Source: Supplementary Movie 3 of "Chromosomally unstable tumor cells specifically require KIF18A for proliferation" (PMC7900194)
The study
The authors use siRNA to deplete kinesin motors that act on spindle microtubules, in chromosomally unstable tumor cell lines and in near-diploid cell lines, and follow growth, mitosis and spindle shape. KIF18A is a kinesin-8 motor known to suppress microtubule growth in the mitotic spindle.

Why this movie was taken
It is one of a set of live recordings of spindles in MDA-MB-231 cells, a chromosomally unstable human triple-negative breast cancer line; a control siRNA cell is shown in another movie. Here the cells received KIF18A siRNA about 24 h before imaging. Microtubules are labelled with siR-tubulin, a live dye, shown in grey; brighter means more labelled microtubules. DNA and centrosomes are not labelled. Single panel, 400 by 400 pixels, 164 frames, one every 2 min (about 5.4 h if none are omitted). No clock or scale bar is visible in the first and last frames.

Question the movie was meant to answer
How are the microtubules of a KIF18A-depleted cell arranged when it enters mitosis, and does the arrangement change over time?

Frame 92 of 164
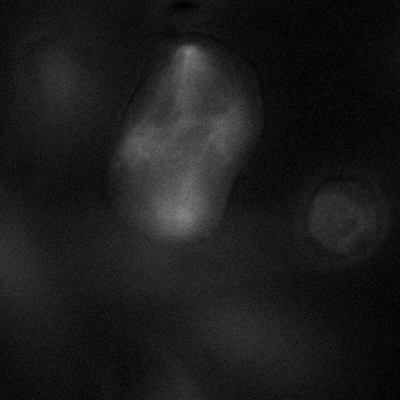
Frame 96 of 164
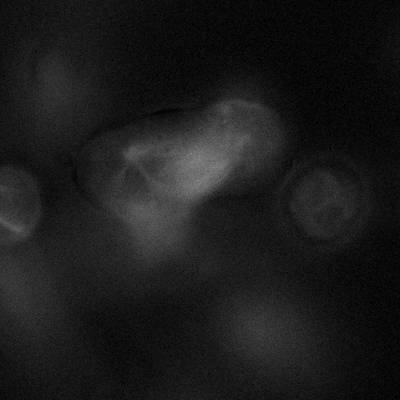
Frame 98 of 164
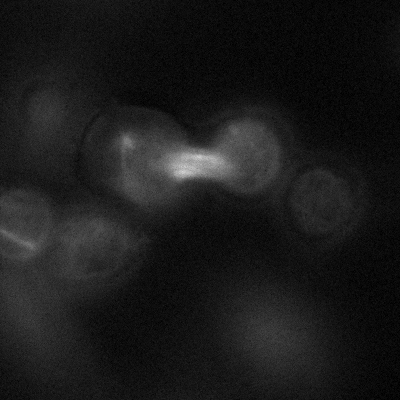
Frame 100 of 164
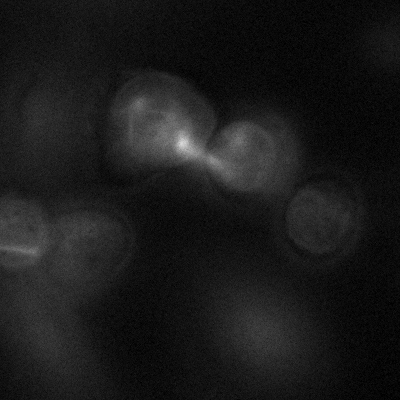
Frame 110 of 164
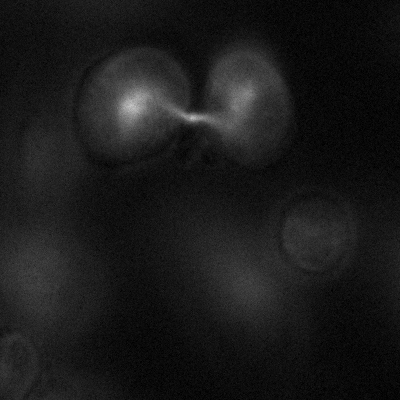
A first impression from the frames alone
Four poles and three lobes, but only two tethered daughters: third daughter or a lobe taken back?. Seen: three lobes at frame 96; a midzone and bridge between only two bodies from frame 98; a separate tapered body nearby with no visible bridge, while another neighbour drifts in along the same side. The larger tethered body is clearly larger at frames 98 to 108. Known: multipolar cells can complete some furrows and regress others. Inference: the notes favour a third daughter, but the third lobe could instead have been drawn back into the larger daughter, giving it two poles and two chromosome sets. Loss of a lobe within 4 min, without a bridge resembling the one that then lasts over 100 min, is surprising for complete pinching off. The lower combined volume favours a third daughter, if the mother was near spherical.

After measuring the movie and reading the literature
Four-pole cell divides in two, lobe drawn back
In one tumor cell with four spindle poles, three lobes formed briefly but only two joined daughters were seen afterwards, most likely because one lobe was pulled back within minutes and the body that appeared beside it was a neighbour coming into focus rather than a third daughter.

The cell holds a four-pole spindle until about frame 91 and then elongates. At frames 94-96 it has a left body, a right body and a lobe pointing down, plus a smaller ragged protrusion at the top. The first reader saw this correctly: three lobes, then one midzone and one bridge between two bodies, with a separate tapered body nearby.

What could not be tested comes first. There is no DNA label, no z-stack, and the body could not be tracked before frame 98. The reading below is for one cell.

The pixels favour a lobe taken back over a third daughter. The lobe shortens over several frames: its lower edge rises through y = 267, 262, 244 and 206 in frames 95-98, partly by drift. At 97 it is still broadly joined to the left cell. A fibre from the left pole runs toward it and stays inside the left daughter to frame 100, and the right daughter shows two foci at 97. This fits a two-and-two sharing of poles, but the second pole on the left is inferred, because it blurs after 95.

The tapered body appears suddenly at 98, about 65 pixels from where the lobe was, with an interphase-like network, a dark nuclear area and no bridge. Signal in its place had risen since about frame 76 and haze around it fell as it sharpened, although blur from the lobe may contribute. It blurs again afterwards. I read it as a neighbour moving into focus, by inference.

Several measurements go the other way. By hand the two daughters sum to about half of a spheroid mother, against 0.92 and 1.05 in Movies 1 and 4. The dividing cell loses more thresholded signal at 97-98 than in earlier steps. The body is nearly as bright as the lower left daughter. A mother half as tall as wide would explain the size, but her height is unknown, so a third daughter keeps about one chance in five.

A similar event is seen in Movie 4, where a two-lobed half becomes one round cell; the control divides simply. That is one of four movies opened, with two not testable, and gives no rate and no link to KIF18A.

The source paper scores poles on entry and pole splitting; the passages and figures I opened do not describe how this cell divides. The outcome is in print: PMC3071733 describes a four-way anaphase merging in telophase into two daughters joined by one midbody, and PMC4891019 three-way divisions fusing to two. The observation is real and ordinary for multipolar cells.

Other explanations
1. The tapered body is a third daughter pinched off from the lobe. FOR: appears at 98 as the lobe disappears; size deficit; extra signal loss at that step; body brightness (57) is close to the lower left daughter (66). AGAINST: lobe still joined to the left cell at 97, body centred about (90,245), some 65 px from the lobe, one frame later; no second midzone or bridge; interphase-like look; signal at its place rising beforehand. No track from elsewhere was obtained, so not excluded. Likelihood about 0.1.
2. A third daughter lies out of focus and the body is unrelated. FOR: size deficit of about 35-50%; lobe partly defocused at 96-97. AGAINST: the area below and between goes dark at 98 (about 15 against 27); no third bridge later. Likelihood about 0.12.
3. Three lobes are only a projection or focus effect of an ordinary two-way furrow. AGAINST: four distinct poles and concave outlines. Likelihood about 0.03.

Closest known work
Nearest: PMC3071733 (opened, passages): GFP-tubulin imaging of chrysotile-treated lung cancer cells; Fig. 6E legend, a cell entering anaphase with four daughters that merged in telophase to form only two, linked by one midbody. Same: multipolar, tubulin label, merging in telophase, one bridge. Differs: cell line and treatment. Left as new: only that it occurs in a KIF18A-depleted MDA-MB-231 cell.
PMC4891019 (opened, passages): division in three followed by fusion to two daughters that may complete cytokinesis. Same outcome.
PMC2289843 (opened, passages): tetrapolar metaphase through tripolar ana-telophase to three nuclei; DNA followed, not microtubules.
PMC6721694 (opened, passages): polyploid cells divide in two, three or more.
PMC2719800 (not opened; abstract opening only): multipolar anaphases very rare in chromosomally unstable cells.

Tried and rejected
Volume as a decisive test: mother height unknown, automatic fits failed on frames 47-75 and in dim movies; the hand ratio goes against my reading and is kept as such. Signal budget: threshold-dependent, and the dye reports polymer. Brightness of the body: does not discriminate. Tracking the body before 98: only box intensities were possible. Counting poles on the left after 96 by spot detection: many weak peaks.

